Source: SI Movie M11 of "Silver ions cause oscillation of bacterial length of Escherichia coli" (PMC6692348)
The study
The authors use time-lapse microscopy to follow the morphology of individual live Escherichia coli exposed to antimicrobial silver ions (Ag+), and measure cell length over time.

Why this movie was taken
It is a small crop from the silver-treated recordings, one of several single-cell examples used to compare how individual bacteria respond. The strain is Keio JW1225 (Δhns) carrying a plasmid for H-NS fused to mEos3.2; no fluorescence is shown here. Log-phase cells received 60 µM Ag+ and were placed on a 1% agarose pad of growth medium also containing 60 µM Ag+ (from AgNO3), in a sealed chamber at room temperature. Single panel, phase contrast, 100X objective, with autofocus; bacteria appear dark on a grey background. Frames were acquired every 8 s, and silver recordings lasted about 12 h; the file has about 360 distinct images, so it is probably subsampled, and its exact interval is not stated. Acquired pixels were 160 nm; the length of the black bar at top left is not given.

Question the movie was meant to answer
How do the size, shape and appearance of these individual bacteria change, if at all, during silver exposure?

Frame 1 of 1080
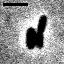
This small cluster of *E. coli* probably holds two or three rods pressed side by side: a shorter cell, and beside it either one long cell or two daughters still end to end. A bend and a slight notch partway along the long body favour a recent or unfinished division. In a wider recording of the same cells, where dark tones are less clipped, the body is paler at the bend, as at a constriction, although no septum is resolved.

Each rod is a peptidoglycan-walled cylinder held under turgor between its inner and outer membranes. In growing cells, MreB-guided wall synthesis lengthens the cylinder at nearly constant width, and FtsZ directs septation at midcell. The cells look dark because their dense cytoplasm, packed with protein, ribosomes and nucleoid, delays light. Phase darkness therefore reports retained contents, but the cells are shown as solid black, so only a large loss would be visible.

Silver is known from other work to enter through porins, bind thiols, and disturb respiratory enzymes, membranes and DNA-associated proteins. The experiment asks whether these cells elongate, divide, stall, shrink or lyse under 60 µM Ag+. Here H-NS, a nucleoid-organising protein, comes from a plasmid as a fusion, so its behaviour is not visible.

At the start the bodies are smooth-sided and round-ended, with no bulge, pale ghost or retracted cytoplasm. Their envelopes appear intact, but one frame cannot show whether they are growing or already arrested.

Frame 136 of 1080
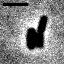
Net wall extension is almost stalled in both cells: for about the first hour the long body does not lengthen measurably, and by about 1.5 h it has gained only some 3–5%, near the limit of measurement. The shorter rod keeps its length to within about 2%. The bend in the long body has neither deepened into a clear separation nor straightened. In another recording of the same study, presumably untreated, cells form small microcolonies within about 80 min, so this is far below the growth these bacteria can achieve.

Silver is probably holding back growth by impairing respiration and thiol-containing enzymes, starving wall synthesis and septation of energy and precursors. Adaptation to the pad or a growth lag could contribute.

The bodies remain dark, so the cells have kept most of their dense cytoplasm: growth has nearly stalled without visible lysis. Whether the rod is dead or only arrested cannot be told from shape alone.

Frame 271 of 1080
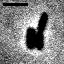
The long body is elongating slowly, while its shorter neighbour remains arrested. Both free ends of the long body move outward from the bend, leaving it roughly 15% longer than at the start, with most of the gain made over these 1.5 h. Single frames waver, but the trend persists when frames are averaged and affects both halves, so drift or tilt is unlikely to explain it. The shorter cell stays within about 2–3% of its starting length.

The long body therefore probably retains enough energy and precursor supply to insert new wall, though slowly. Turgor stretching the existing wall could add to the gain. Silver may be partly bound by thiols in the cells or medium, or limited by efflux, but neither is visible. Neighbours on the same pad can differ in silver uptake, damage or cell-cycle stage.

The bend persists without a clear separation, so one filamenting cell and two joined daughters both remain possible. Both bodies stay dark, with no sign of lysis.

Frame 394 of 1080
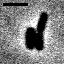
The long body keeps elongating: over this interval both its free ends advance again, and it is now about 20% longer than at the start, some 5.7 µm against 4.7 µm. Growth has run slowly but steadily since about the first hour, at a pace that would take roughly 12 h to double the body. Both halves beyond the bend lengthen by similar fractions, so wall insertion is probably spread along the body and not confined to one pole.

The shorter rod is at most about 5% longer than at the start, close to the limit of measurement. Silver thus holds both cells far below normal growth but not equally; a difference in silver load or repair is a plausible reason, though neither is visible.

The pinch at the bend does not deepen, so growth continues while division stays blocked or delayed. Septation needs its own protein assembly and wall synthesis, and could be the more silver-sensitive step, but this is a guess. Both bodies remain dark and keep nearly the same width, with no bulging or ghost formation about 4.4 h into exposure.

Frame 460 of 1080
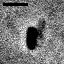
The long cell has lysed: its envelope failed and most of its dense cytoplasm escaped, leaving a faint, patchy ghost. The main loss falls between two consecutive recorded images, about 80 s apart, near 4.4 h. Both halves empty in that same step, which favours one continuous cytoplasm over two sealed daughters, although near-simultaneous lysis of two is possible.

The ghost is some 15–20% shorter than the intact body, almost all of it at the free outer end, as expected if the wall recoiled when turgor was lost, though a faint tip could be missed. Over the next 40 min or so the ghost keeps clearing: the half lying beside the rod pales towards background first, the outer half more slowly, while material at the bend stays dark. That slower clearing fits diffusion of larger material out through the broken envelope. Silver damage to the membranes, perhaps with weakened wall upkeep, probably accumulated until a breach; no bulge is resolved beforehand.

The shorter rod, pressed alongside, stays dark and intact. It looks slightly longer at once, but this coincides with the loss of its neighbour's halo and is not growth. Neighbours sharing the same silver pad thus differ sharply in outcome, and it was the elongating cell that burst.

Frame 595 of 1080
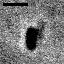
The surviving rod remains non-growing and intact, while its lysed neighbour continues to lose material. Over roughly another 1.5 h, to about 6.6 h, the rod keeps its length, width and dense darkness. Its envelope therefore probably still holds the bulk of the cytoplasm, though slow leakage of ions or small metabolites would be invisible here, and an intact body need not be alive.

The ghost's patches flicker between frames, but averaged over time its outer half fades to less than half the contrast it had just after lysis, and the half beside the rod becomes nearly indistinguishable from background. The residue at the bend stays equally dark. Most cytoplasm escaped at lysis; what leaves slowly is probably larger material, and what remains is probably the wall sacculus with membrane, and perhaps DNA or silver-aggregated protein too bulky to diffuse away. In osmotically lysed *E. coli*, cell-shaped ghosts retain their DNA after losing cytoplasmic protein (PMC3869158).

Lysis next door has neither spread to the rod nor been followed by its regrowth. Thiols in the spilled cytoplasm could in principle bind some nearby silver, but any such relief has not visibly restarted wall synthesis.

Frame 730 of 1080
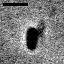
The rod stays arrested and full, and its lysed neighbour remains a ghost that now changes only slowly, to about 8.1 h. The rod keeps its dense darkness and has not lengthened; if anything it is 1–2% shorter, within what focus could produce. Its far end looks more tapered in some frames but blunt again in others.

The ghost's outer half is fading much more slowly than in the first two hours after lysis, and the half beside the rod has cleared to background. The residue at the bend persists undiminished some 3.5 h after lysis. Because the cleared half also lies against the rod, blur from the rod alone does not explain the dark bend. It marks the suspected division site, so bulky or bound material such as DNA, aggregated protein or a partial septum may be held there.

The earlier note tied the rod's darkness too firmly to a sealed envelope: silver might also have aggregated its cytoplasm, holding protein in place even if the membrane leaks. Silver overlaps with sulphur inside exposed *E. coli*, which supports such protein aggregates (PMC4699211). A dormant cell and a dead but unlysed one would look alike here.

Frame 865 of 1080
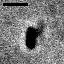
The rod remains non-growing and full but is beginning to shorten slightly, to about 9.6 h: averaged over many frames it is some 3% shorter and slightly slimmer than just after its neighbour burst. Individual outlines waver more than this, and a slow focus change could contribute, so gradual loss of turgor or cytoplasmic volume is possible but not established. No constriction persists.

About 5 h after its neighbour lysed, the rod has neither resumed wall synthesis nor lysed. That makes a short growth lag an unlikely explanation and fits lasting silver inhibition or death, but a long lag is not excluded: cultures under lower, micromolar silver have restarted after 9 or 17 h (PMC4699211). One guess is that a cell halted early stops remodelling its wall and so avoids the breach that emptied its growing neighbour, but one pair of cells cannot test this.

The ghost's residue remains strongest at the bend and holds steady there, while its outer half pales only a little further, so what is left is probably bound to or trapped by the envelope.

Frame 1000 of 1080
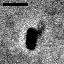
The rod stays dense and non-growing and continues to contract very slightly, while its lysed neighbour remains a ghost, to about 11.1 h. The pointed look of the rod's lower end was a flicker, since that end is blunt again, but the averaged length is now about 4% below its value just after the neighbour burst, and its width has narrowed by a similar fraction. Slow water and solute loss through a damaged membrane would shrink a turgid rod this way; a focus change remains possible because the effect is near the limit of measurement.

The rod has therefore gone through almost the whole exposure without sustained growth, division or lysis. A crosslinked peptidoglycan sacculus can keep a rod's form without active metabolism, and silver-aggregated protein could keep the interior dark, so this stability fits either dormancy or death. Regrowth in silver-free medium or a membrane-permeability dye would be needed to tell them apart.

The ghost's outer half fades hardly at all now, and the residue at the bend is unchanged, so little more seems able to leave the remnant.

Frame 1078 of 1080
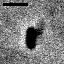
The rod ends the movie, at about 12 h, still dense and non-growing beside its neighbour's ghost, and about 5% shorter and slimmer than just after that neighbour burst. No constriction persists. The contraction is gradual, unlike lysis, and so fits slow loss of turgor or volume, though focus could contribute. In the wider recording of the same field most cells hold their length over these hours, while a few shrink and pale by more than 10% without bursting, so slow shrinkage does occur under this exposure. The ghost's bend residue flickers from frame to frame but is steady on average, so neither fresh leakage from the rod nor refilling of the ghost is supported.

Under the same silver exposure, then, one cell stayed arrested without lysing, while the other elongated slowly for about 4.4 h before abruptly losing most of its contents. Growth inhibition and envelope failure are therefore separable: the cell that burst was the one still growing. Silver probably limits energy supply and biosynthesis early, whereas breaching the envelope needs further damage, perhaps made worse by wall remodelling in a growing cell. Whether the remaining rod is dormant or dead is unresolved, and silver's role in either individual fate is inferred.

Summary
*E. coli* keeps its rod shape because a crosslinked peptidoglycan wall resists turgor, and it lengthens only if energy and precursors support new wall insertion. In other work, silver binds thiols and disrupts respiration and membranes, so it probably limited these processes here. The clock of a wider recording of the same cells shows that the movie spans 12 h.

The long body, a single cell or two joined daughters, barely changed for about an hour, then elongated slowly and steadily at both ends, reaching about 15% above its starting length by 3 h and 20% by 4.4 h. It then lost most of its phase-dense cytoplasm within about 80 s, leaving a ghost some 15–20% shorter. No bulge was resolved beforehand, so a sudden envelope breach is the likely cause. The ghost's two arms went on paling, mostly over the next two hours, while residue at the bend persisted to the end. The shorter rod gained at most about 5% before its neighbour burst, never divided or lysed, and contracted by about 5% during the last 5 h or so. It may be dormant or dead.

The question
The movie answers clearly for appearance and, once frames are averaged, for size. The long body lengthened progressively (frames 1, 136, 271, 394), then turned from dark and full to a faint, shorter ghost (460, and still at 595–1078). The shorter rod kept its rod shape and dense darkness, with only a small late contraction (about 730 to 1078) that focus could partly explain. Neither cell visibly divided. Cells in another recording of the study, presumably untreated, form microcolonies within about 80 min, so growth here was strongly held back. Two bodies cannot give the frequency of each outcome, and silver's role in each individual fate remains inferred.

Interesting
1. The cell that kept growing is the one that burst, and its ghost recoiled to about its starting length. Growth may demand wall remodelling that a damaged envelope cannot survive, and part of the elongation may have been turgor stretch and not new wall. Confidence is high for the elongation and low for the link to lysis, since this is one pair of cells and a faint ghost tip could be missed. Labelling new wall, plus small osmotic shocks, would test it.

2. Both halves of the bent body emptied in the same 80 s step, which suggests one shared cytoplasm and unfinished division. Afterwards the half beside the rod cleared sooner than the outer half. Confidence is moderate, since two daughters could lyse nearly together. Photobleaching a cytoplasmic fluorescent protein in one half before lysis would show whether the halves exchange contents.

3. Dark residue stayed at the ghost's bend, the suspected division site, for over 7 h while the arms paled. It may be nucleoid, which lysed *E. coli* ghosts can retain (PMC3869158), silver-aggregated protein or septal material. Confidence is high that the residue persists there but low about its composition; overlap with the rod may add darkness, although the other stretch of ghost lying against the rod cleared. DNA and protein stains, the H-NS fusion, or electron microscopy with elemental mapping for silver could identify it.

